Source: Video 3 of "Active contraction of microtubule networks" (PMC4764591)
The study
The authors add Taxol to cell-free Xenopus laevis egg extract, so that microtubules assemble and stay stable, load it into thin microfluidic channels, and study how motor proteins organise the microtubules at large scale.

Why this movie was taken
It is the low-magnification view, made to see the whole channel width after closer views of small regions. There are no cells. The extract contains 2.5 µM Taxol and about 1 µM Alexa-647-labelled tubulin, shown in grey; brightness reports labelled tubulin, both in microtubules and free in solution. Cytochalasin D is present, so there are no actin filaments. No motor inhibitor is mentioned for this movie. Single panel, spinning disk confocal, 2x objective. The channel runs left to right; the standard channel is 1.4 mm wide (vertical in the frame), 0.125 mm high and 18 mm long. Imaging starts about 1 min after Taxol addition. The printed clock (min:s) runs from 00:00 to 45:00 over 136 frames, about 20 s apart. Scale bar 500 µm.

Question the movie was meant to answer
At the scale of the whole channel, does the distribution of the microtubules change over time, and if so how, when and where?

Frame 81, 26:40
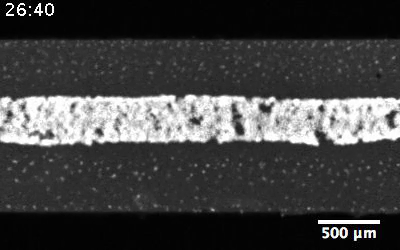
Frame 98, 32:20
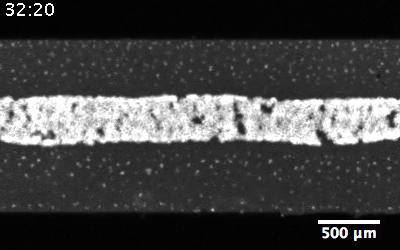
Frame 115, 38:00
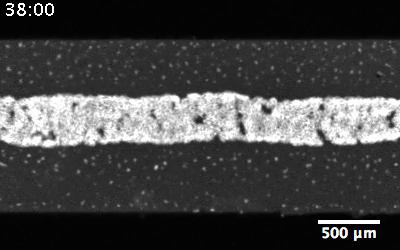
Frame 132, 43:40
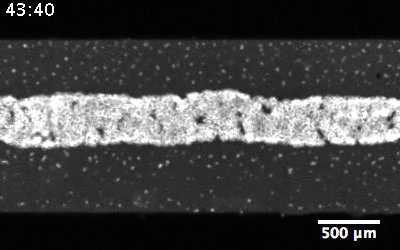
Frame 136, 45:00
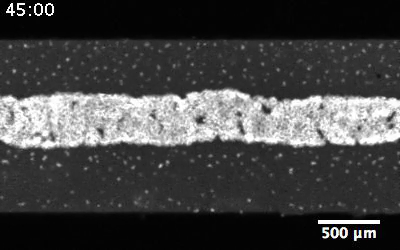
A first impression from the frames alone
The gel bends sideways as its cracks close, suggesting a switch from lengthwise tension to lengthwise compression. Seen in frames: from about 25:40 the band is no longer straight. Upstream of the slit one margin bulges outward while the opposite margin is indented, so the midline bows, and a step in the margin develops next to the slit. The slit and the oblique crack narrow over the same late period. The notes treat gap closure and a wavier margin separately. A bend shared by both margins is what a slender gel does when pushed along its length. Inference: early axial tension opens transverse cracks, then axial compression or confined swelling closes them and bows the band. Lengthwise swelling of a gel held at distant points could give both the bending and the widening, with little net shortening.

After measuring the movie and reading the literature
Contracted microtubule band later bends sideways
Late in the recording, long after most of its contraction, a microtubule gel in frog-egg extract bends sideways; this bending recurs in all four channel widths filmed, but the closing of cracks along with the bend was seen in only one recording, and the force that bends the gel was not measured.

The forces were not measured and the channel ends were not imaged, so the cause of what follows is untested, and the tests across recordings are mixed.

The first reader's observation is right. After contracting to about a quarter of its width, the gel grows a hump beside the slit, from about 1 px at 25:00 to 6.2 px, or 50 µm, at 45:00, with both margins moving together. The slit's dark area peaks at 26:40 and falls by 72%, the crack shrinks too, and the width rises 7.6% from its minimum at 29:20. Fixed walls, a fixed speck and a threshold test exclude drift and segmentation artefacts.

In this recording, lengthwise strain changes sign as proposed: about +0.27 and +0.14% per five minutes before 25 min, -0.37, -0.25 and -0.12% after 30 min. The early values are weak, 2.3 and 1.3 standard deviations from zero. The whole field loses only 0.74% of its length, while intact gel upstream lengthens and the slit and crack zones shorten, so gaps close mainly by gel moving within the field (inference).

How general is it? Late bending appears in 5 of 5 independent recordings: four widths and the torn gel. The rest does not generalise. Stretch turns to shortening in 1 of 4 widths; 0.9 and 0.44 mm turn the other way, lengthening slightly as they bend, and 0.16 mm shortens strongly throughout its tracked period. Gap closure accompanies bending in 1 of 3 measured bands, and widening exceeds error in 1 of 3. The paper's mean contraction curves do not show a late re-widening either.

Slight lengthening with bending suggests regrowth of a confined gel. Strong shortening with bending in the narrowest channel suggests slack arriving from outside. Video 4's gel curls with one end free, so bending alone is no proof of compression, and bodies in the cleared fluid still drift along the channel late in the movie, so flow may load the gel. I favour lengthwise compression of the main gel at about 40%.

The paper measures width averaged along the channel and mentions tearing and possible ageing; I found no mention of band bending, crack closure or lengthwise strain in the text passages read or in Figures 1, 2, 3, 5 and 6 with their supplements. The nearest known case is spontaneous buckling of contracting actomyosin sheets, PMC6018151. What is left as new is modest: late in-plane bending of contracted microtubule bands in channels, with crack closure and a strain change in one recording.

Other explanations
1. Slack or load brought in from outside the field by gel sliding along the channel or by fluid flow (about 30%). For: earlier gel drift; satellite bodies drift 2-6 px per 5 min at 30-45 min; 0.16 mm shortens strongly as it bends. Against: in the main movie flow and gel drift slow down while the hump grows at a nearly constant rate; 0.9 and 0.44 mm lengthen.
2. Intrinsic curling from unequal contraction of the two margins or notches, with no end load (about 25%). For: Video 4 curls with one end free. Against: does not explain shortening on both faces at the slit, or lengthening of intact gel.
3. Shear or step along the slit only (about 4%): the step is real, but the midline bends over about 100 px and elsewhere too.
4. Drift, focus or threshold artefact (about 1%): excluded by fixed walls, speck and threshold test.

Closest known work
Nearest: PMC6018151 (opened in passages). Contracting actomyosin sheets buckle spontaneously. Same: a contractile cytoskeletal gel that buckles. Differs: actin, free sheet, out of plane at the periphery, driven by contraction and density gradients. New here: in-plane late bending of a microtubule gel band in a channel, in one recording with closing cracks.
PMC9835929 (opened in passages): microtubule/kinesin-4 gels contract, then the surface roughens; self-tearing at high density. Same order of two stages; no shared-margin bend or lengthwise strain.
PMC4764552 (opened): commentary on the source; no network bending.
PMC9617906 and PMC5615920: openings only, not opened; extensile gel that bends or buckles, and theory of contracting or expanding networks.

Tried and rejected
Dropped after the final check: a general late re-expansion at all widths (widening within error in 0.9 and 0.44 mm; flat published means), and bending linked to crack closure in general (1 of 3). Rejected: one-sided widening; drift and threshold artefact; bending as proof of compression (Video 4 free end); whole-field shortening alone as the source of gap closure (0.74%). Method failures: unreliable tracking quality values in a check for frames 21-49; crash; misplaced 0.16 and 0.44 mm crops in a check, redone; tracking lost in 0.9 mm frames 31-61 and 0.16 mm frames 16-61, so their early strain sign is partly unknown. Video 4 left-end bend values at late frames include the retracting end.

